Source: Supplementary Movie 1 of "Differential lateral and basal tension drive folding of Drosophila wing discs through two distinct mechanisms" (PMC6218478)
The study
The authors culture wing imaginal discs from Drosophila larvae, film them live, and use cell tracking, laser cuts, drug and genetic treatments and computer simulations to study the mechanics of epithelial folding.

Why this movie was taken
It is part of the basic description of discs in culture, with no drug treatment or laser cut. An early third-instar disc (about 72 h after egg lay) expresses Indy-GFP, which marks cell membranes (grey). Above is an apical (top) view, by the paper's convention dorsal left and posterior up; below is a cross-section with the apical surface of the columnar cells towards the top. Confocal stacks were taken every 3 or 5 min; the printed clock and frame count fit 3 min per frame. The clock runs from -201 to 486 min relative to a reference event defined by the authors ("AAI"). Scale bar 10 µm. Similar published images were computationally denoised; whether this movie was is not stated.

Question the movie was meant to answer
How do the tissue surface and its cells behave over hours in culture, including any change in shape and any cell division, and where and when?

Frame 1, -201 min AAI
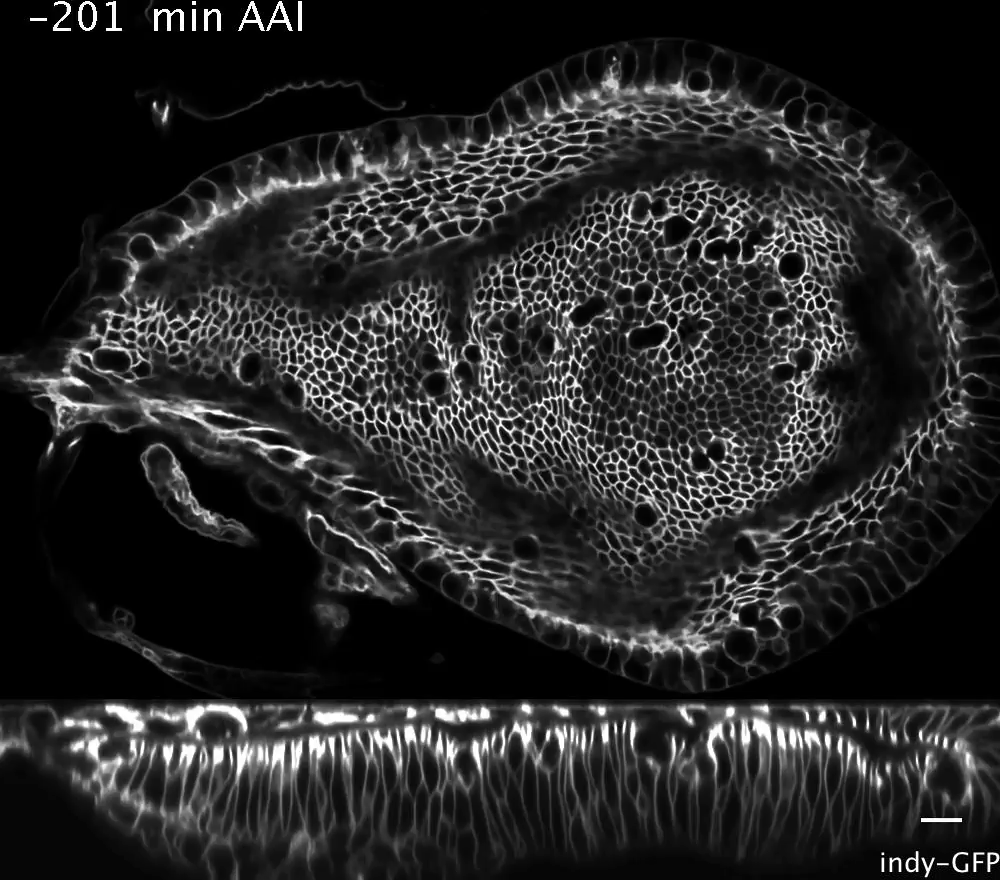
The wing imaginal disc is a folded-over epithelial sac that will form the adult wing, hinge and notum. One face is a pseudostratified layer of tall columnar cells and the other a thin peripodial layer, with a narrow lumen between them. Indy-GFP outlines their membranes: in section, slender columnar cells stand side by side beneath the thin, bright peripodial layer. By the paper's orientation, the presumptive notum tapers toward the stalk dorsally, the rounded pouch lies ventrally, and the hinge lies between.

In discs generally, nuclei sit at different depths and cells round up apically to divide, while actomyosin, adhesion and basal matrix set cell shape. Later in larval life the hinge acquires deep folds. Filming an unperturbed disc asks when and where that shape change begins and whether growth continues in culture.

For now the columnar sheet is mostly flat, with only shallow apical dips and no deep fold in this section. Dark bands around the pouch and beside the notum are probably where the surface curves out of the displayed plane, not gaps. Proliferation looks active: large rounded profiles, probably mitotic cells, are scattered among small polygonal apices, and a few elongated or constricted ones are probably finishing division. Cells toward the margin are stretched along it, suggesting anisotropic tension or compression there.

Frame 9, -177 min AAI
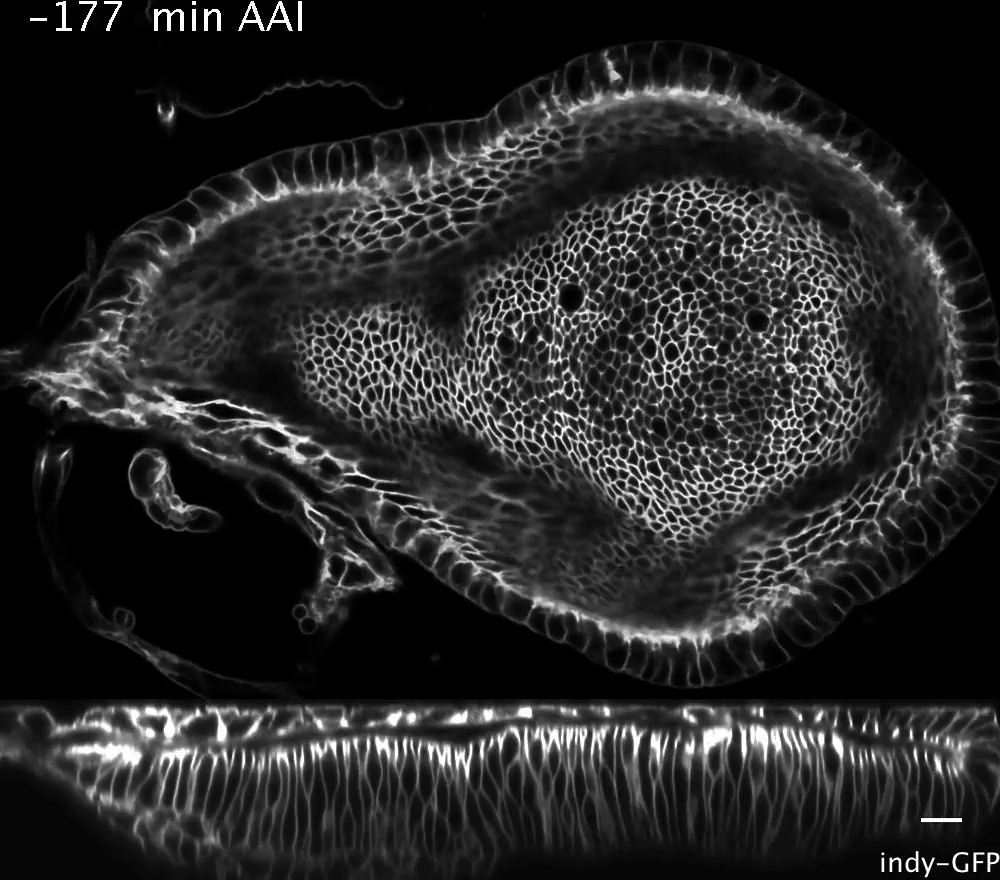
Cells already in mitosis finish, and few others replace them, so division nearly pauses early in this record. The many rounded cells in the pouch and notum are mostly gone by about -192 min. One at the anterior pouch edge is round at -198, two-lobed at -192 and gone by -189, as expected when a cell completes cytokinesis and its daughters rejoin the columnar sheet. New entry probably fell sharply. In other cultured wing discs mitoses also drop within hours of dissection, without arrest at one defined checkpoint (PMC4159298), so a G2 hold is only one possibility, and the movie cannot identify the trigger. One rounded cell has appeared by -180 and another by -177, both in the pouch, hinting at recovery. The opening "active proliferation" should therefore be read as a snapshot of cells already committed to mitosis.

As rounded cells vanish, the apical surface in section becomes smoother, since they no longer displace their slender neighbours. The proximal notum leaves the displayed plane, probably by tissue relaxation or tilt. No deep fold has formed.

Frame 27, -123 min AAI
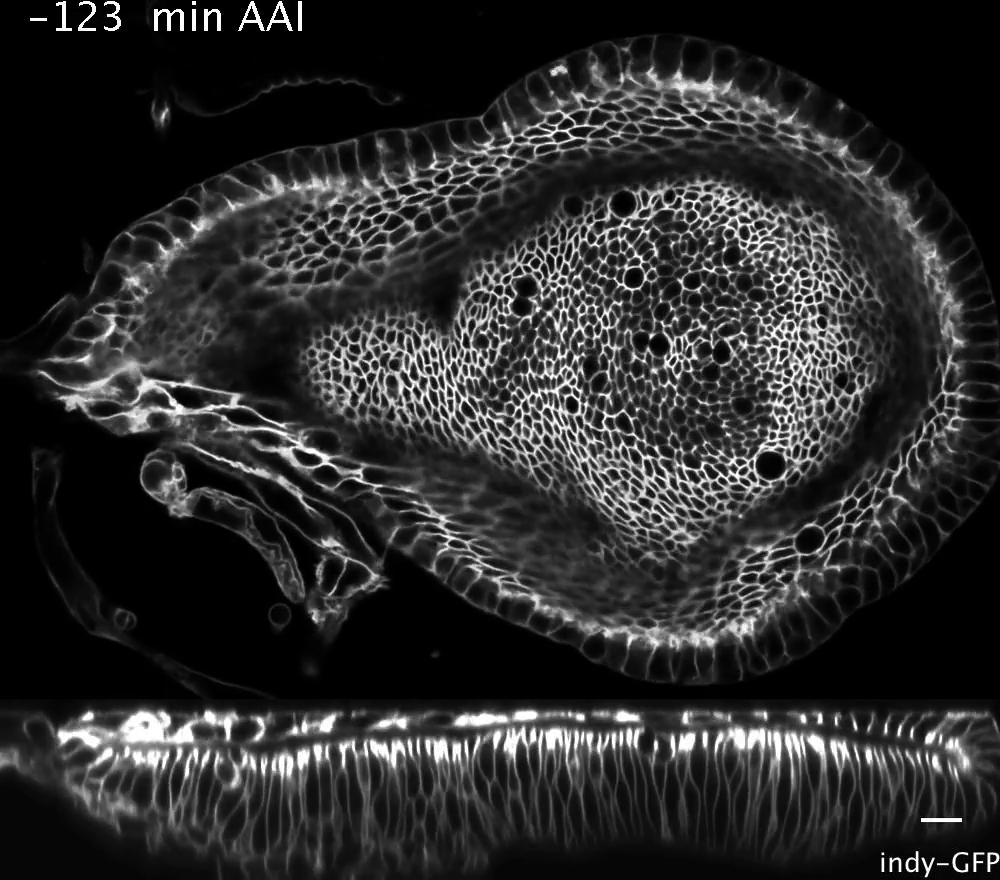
Division resumes across the disc, so the early pause was temporary. Recovery begins with a local cluster: three or four neighbouring cells at the posterior edge of the future hinge round together at about -165 min and have mostly divided by -153. Scattered entry follows, and from two clear mitotic profiles at -177 the pouch reaches roughly ten large or paired ones by -123, without sweeping across it as a front; the notum contributes one at -132. Turnover is quick: a central pouch cell rounds by -168, swells by -159 and is gone by about -153, while one near the posterior edge is round at -159 and two-lobed at -150. The marginal cells anterior and ventral to the pouch divide too, with one rounding at -168 to -159 and a neighbour by -123. The rebound fits cells released from a G2 hold, though recovery of growth signalling in culture would look similar.

In section, mitotic cells sit just beneath the apical surface, where cortical tension and osmotic swelling probably round them among their slender neighbours. Any displacement is local and temporary: columnar cells close in afterwards and the sheet stays smooth, with no deep fold. More marginal cells enter the plane, suggesting slight flattening or tilt.

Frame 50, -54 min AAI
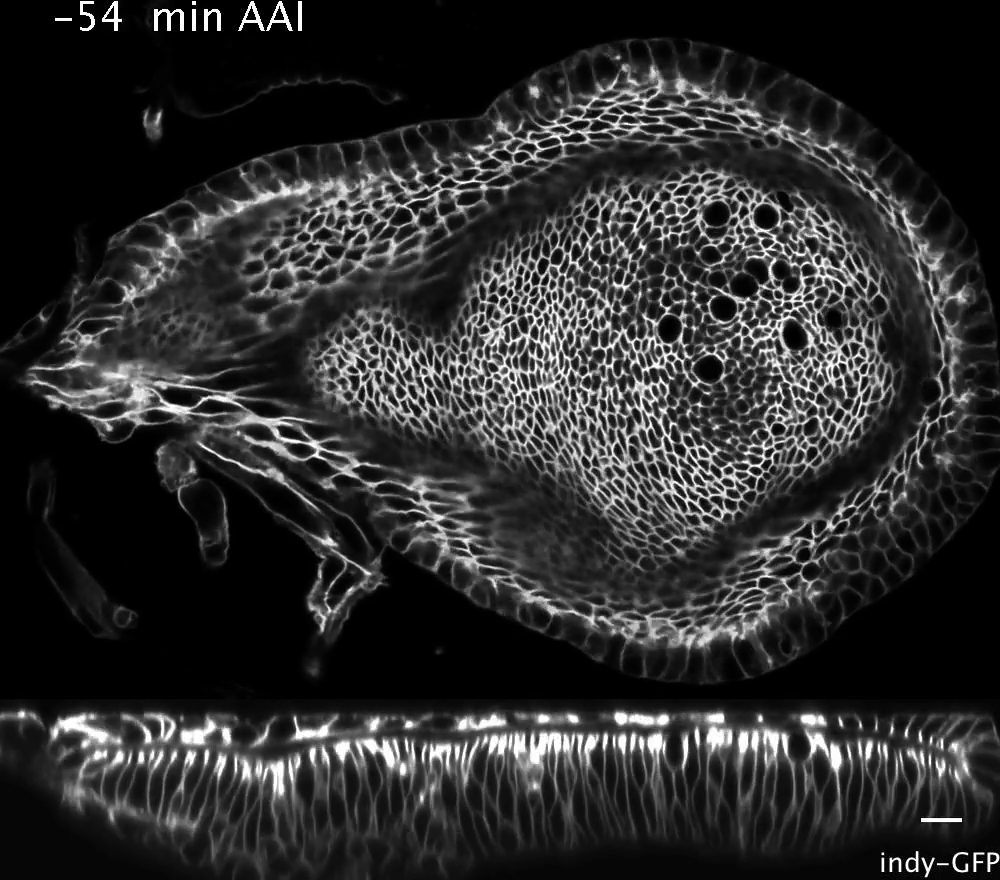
The disc keeps dividing, and by -54 min mitosis is concentrated in the pouch rather than evenly spread. Single rounded cells, pairs and two-lobed profiles appear at changing places within it, so successive cells are entering and leaving mitosis. At -87 a small group rounds near the ventral edge. By -54 about ten profiles crowd the posterior and ventral pouch, while the exposed notum shows none. Such bursts probably reflect partial cell-cycle synchrony among neighbours, perhaps sisters or cells released together from a G2 hold; chance clustering is possible. Margin cells divide too: one posterior cell is round at -99, and several anterior-ventral ones round at -78 and are replaced by smaller profiles.

In section, which runs through the posterior half of the pouch, two mitotic cells occupy the apical ends of the columnar layer at -54, yet the sheet around them does not buckle. A shallow apical dip persists far dorsally, in the notum region, and has not clearly deepened; the presumptive hinge is still flat. Dense mitotic rounding alone is thus not producing a fold here.

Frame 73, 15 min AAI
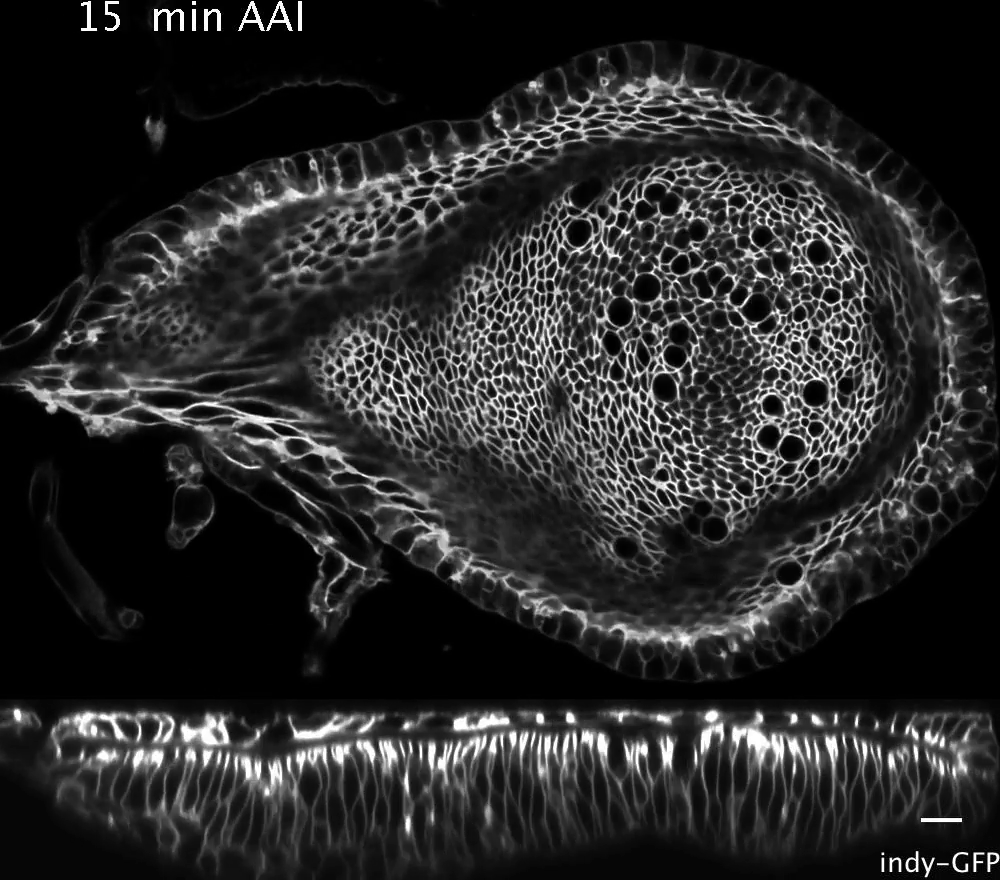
Mitotic entry accelerates while the first sign of apical bending appears within the presumptive hinge. Division thins around -42 min, climbs from about -21, and by 15 some 15-20 large rounded cells and several smaller pairs, probably newly divided daughters, are spread across the pouch. Rounding also reaches its anterior edge and the margin, while the notum shows almost none, so this resembles staggered release of many cells, with local clusters.

From about -9 min a narrow dim streak forms among small apices between notum and pouch and persists at 15, with no large rounded cell there. It is probably the incipient hinge-hinge (H/H) fold, since the clock's zero is the onset of that fold's apical invagination; altered basal or lateral tension could drive it. A second kind of dip behaves differently: on the pouch side of the hinge a small pit opens at -12, fills with a knot of rounding cells by about 0 and has mostly closed by 12, so it looks like a transient displacement around dividing cells. The anterior hinge edge also sinks from the plane as the posterior notch fills in, so tilt may contribute.

The section lies posterior to the streak and shows no hinge bend yet.

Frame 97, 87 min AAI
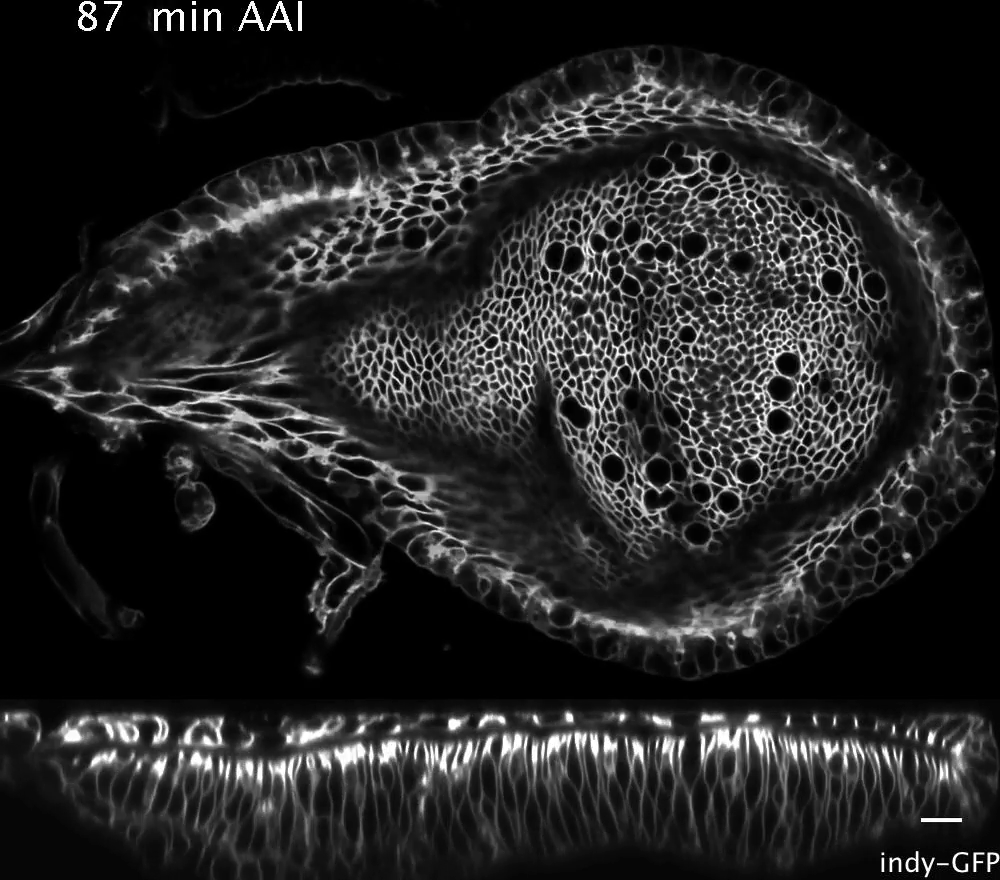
The epithelium has begun to fold: the indentation within the hinge persists, sinks and lengthens anteriorly. The dim streak becomes a sharp dark groove by 39-51 min and by 87 min curves toward the anterior edge, with only a faint line posteriorly. This persistence, with its onset at the clock's zero, favours real bending over tilt and identifies it as the hinge-hinge (H/H) fold. From about 36 min a second faint streak runs roughly parallel, near the future hinge-pouch (H/P) boundary, with deeper pits that come and go along it. Hinge folding has been attributed to locally reduced basal tension and raised lateral tension rather than apical constriction (cited in PMC11961693); membrane label alone cannot distinguish these.

Mitosis continues, its hotspots shifting from ventral pouch at 39 min to the tissue beside the anterior part of the second streak by 87. No large mitotic cell sits in the first groove, but several lie in or beside the second, so rounding probably accounts for some of its passing pits. The section passes just posterior to the deepest groove, explaining why its apical profile is still nearly flat, with a hinge dip of under 2 µm.

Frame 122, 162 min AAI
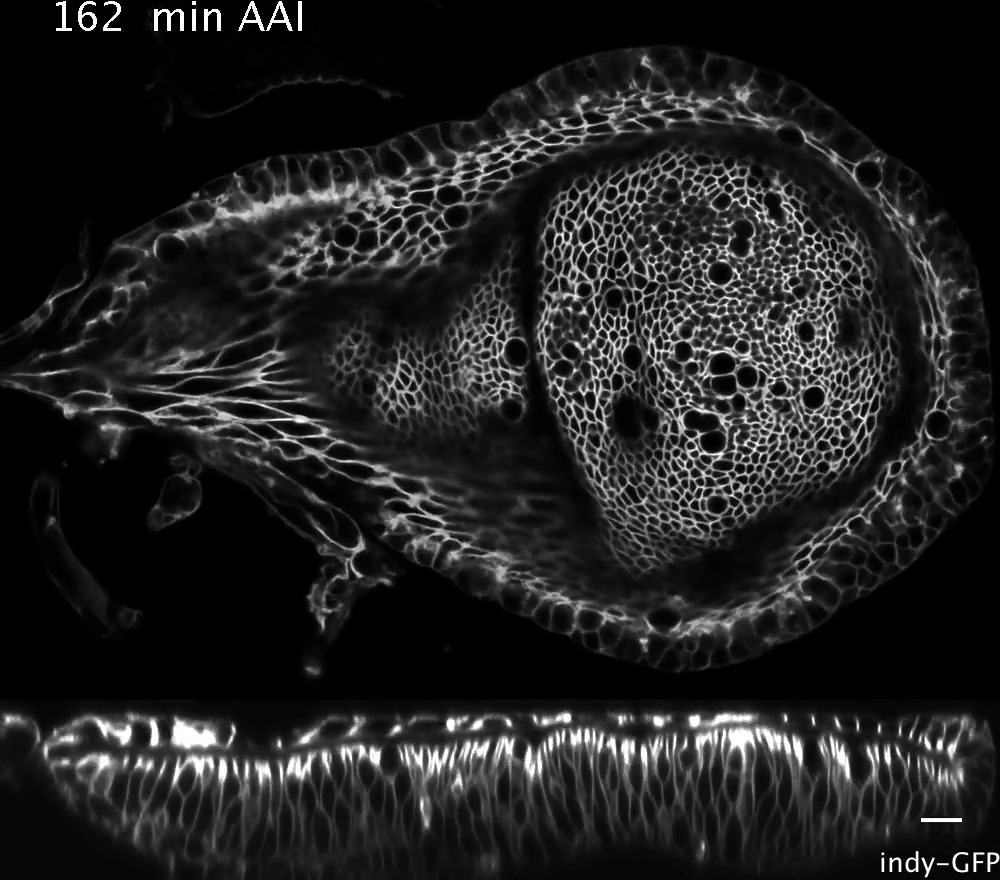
The first fold now spans the hinge, as the groove extends posteriorly from its deep anterior part. It is faint there at 99 min, continuous by 123, and by 162 a dark cleft separates the notum and dorsal hinge from the hinge tissue beside the pouch. From about 111-123 the displayed section also shows this groove as a small apical notch within the hinge, some 2-4 µm below its flanks by 162, confirming bending, while the columnar cells remain tall beneath it. Large rounded cells stay beside the groove rather than lining it, so local mitosis is unlikely to drive its extension; a prepatterned change in basal or lateral tension is more plausible, though tension is not visible here.

The second indentation behaves differently: its depth and position fluctuate, and by 162 its main feature is a compact anterior pit. It may belong to an incipient fold, still incomplete and probably perturbed by cells rounding around it.

Division continues, with pouch clusters shifting from the anterior part at 99 min to the centre by 162. The notum-hinge side also divides again, including two rounded cells bordering the groove at 162, as the visible notum partly sinks from the plane.

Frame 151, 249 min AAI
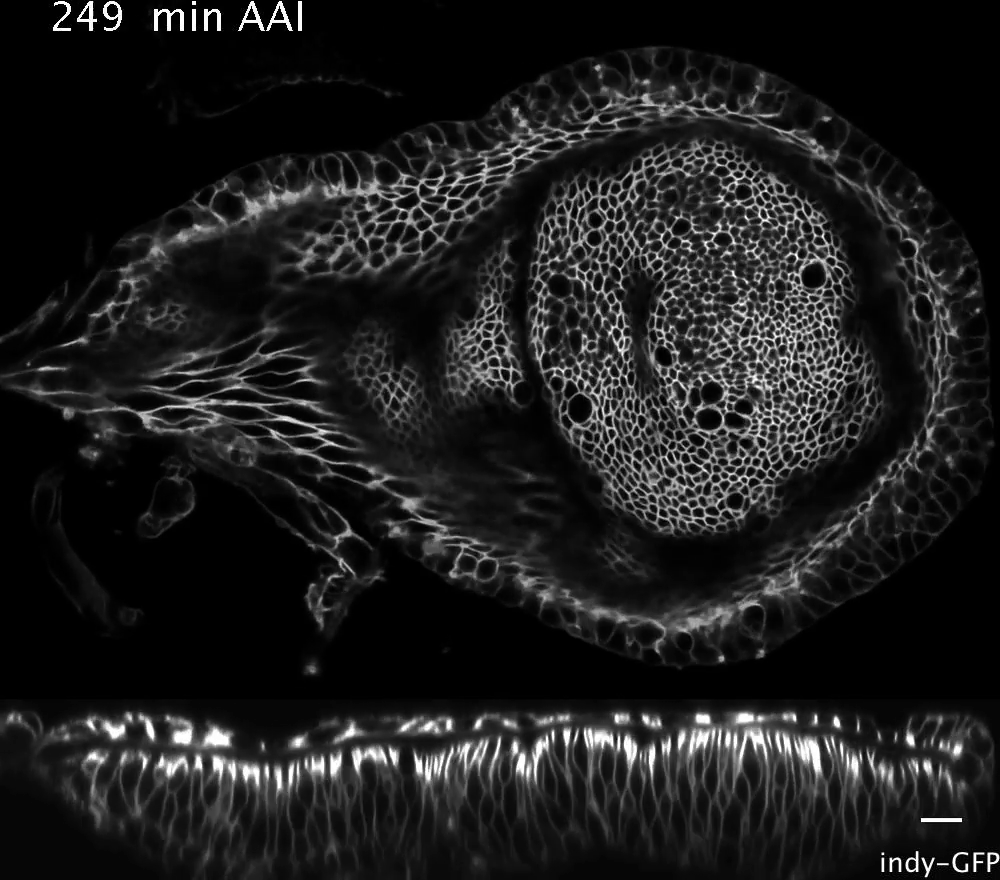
The dorsal epithelium is becoming a set of roughly parallel indentations. The compact anterior pit of 162 min shrinks among rounding cells by 177-192 and does not become the fold. Instead a lasting hinge-pouch slit forms more posteriorly along the same boundary: a faint stripe by about 198, a sharp slit by 228-234 that persists at 249, lined by small apices. A third gap opens dorsal to the first groove, beginning posteriorly at about 180-190 and splitting the visible notum-hinge patch by 249, at the place expected for the hinge-notum fold. The hinge is thus being cut into dorsal and ventral strips.

Mitosis in pouch and hinge dips at about 180-200 and rises again by 220-240, so the slit sharpens while division recovers beside it. Rounding therefore neither sustains nor prevents this fold, although it perturbed the earlier pits. Local lateral or basal tension remains plausible, though unmeasured. The section now shows three shallow dips matching the three gaps, each about 3-4 µm below the hinge crests beside it, over tall cells.

The pouch rim also sinks, isolating an anterior patch and notching the ventral edge, perhaps through doming or tilt. The posterior-dorsal marginal cells round and divide until about 219, then mostly return to polygonal shapes.

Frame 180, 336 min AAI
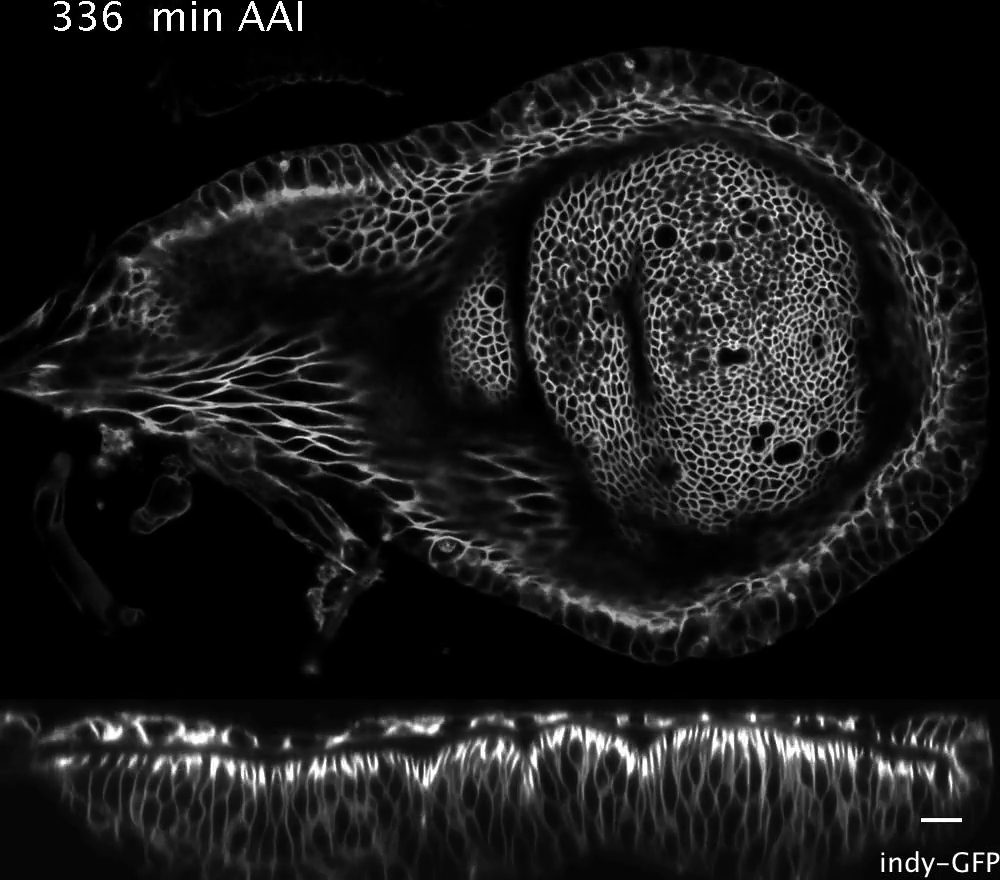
The folds deepen together and the hinge is cut into ridges along most of its length. In section the three shallow dips of 249 min become V-shaped furrows by 336, aligned with the three grooves seen from above and roughly 5-6 µm below the neighbouring ridge crests. The pouch-side one sharpens last, from a dip at about 276 to a clear V by 321. The tall columnar cells between furrows crowd into rounded ridges, so neighbouring bends reshape the tissue between them.

The hinge-pouch groove lengthens mainly anteriorly, while its posterior end stays nearly fixed. Anteriorly, an isolated patch divides at 264-279, rejoins the main epithelium by 291-306, and is then crossed by the groove as a dim band. The ventral notch also fills in, so the earlier sinking of the rim was partly reversible. The small notum patch dorsal to the hinge drops from view by about 306, consistent with the hinge-notum furrow deepening.

Mitosis is frequent at about 255-270, with roughly a dozen rounded cells lining the hinge ridge and dotting the pouch, then falls to about half that. A mitotic cell sits beside the pouch-side furrow at 306, yet the furrow outlasts it, which favours sustained tension differences.

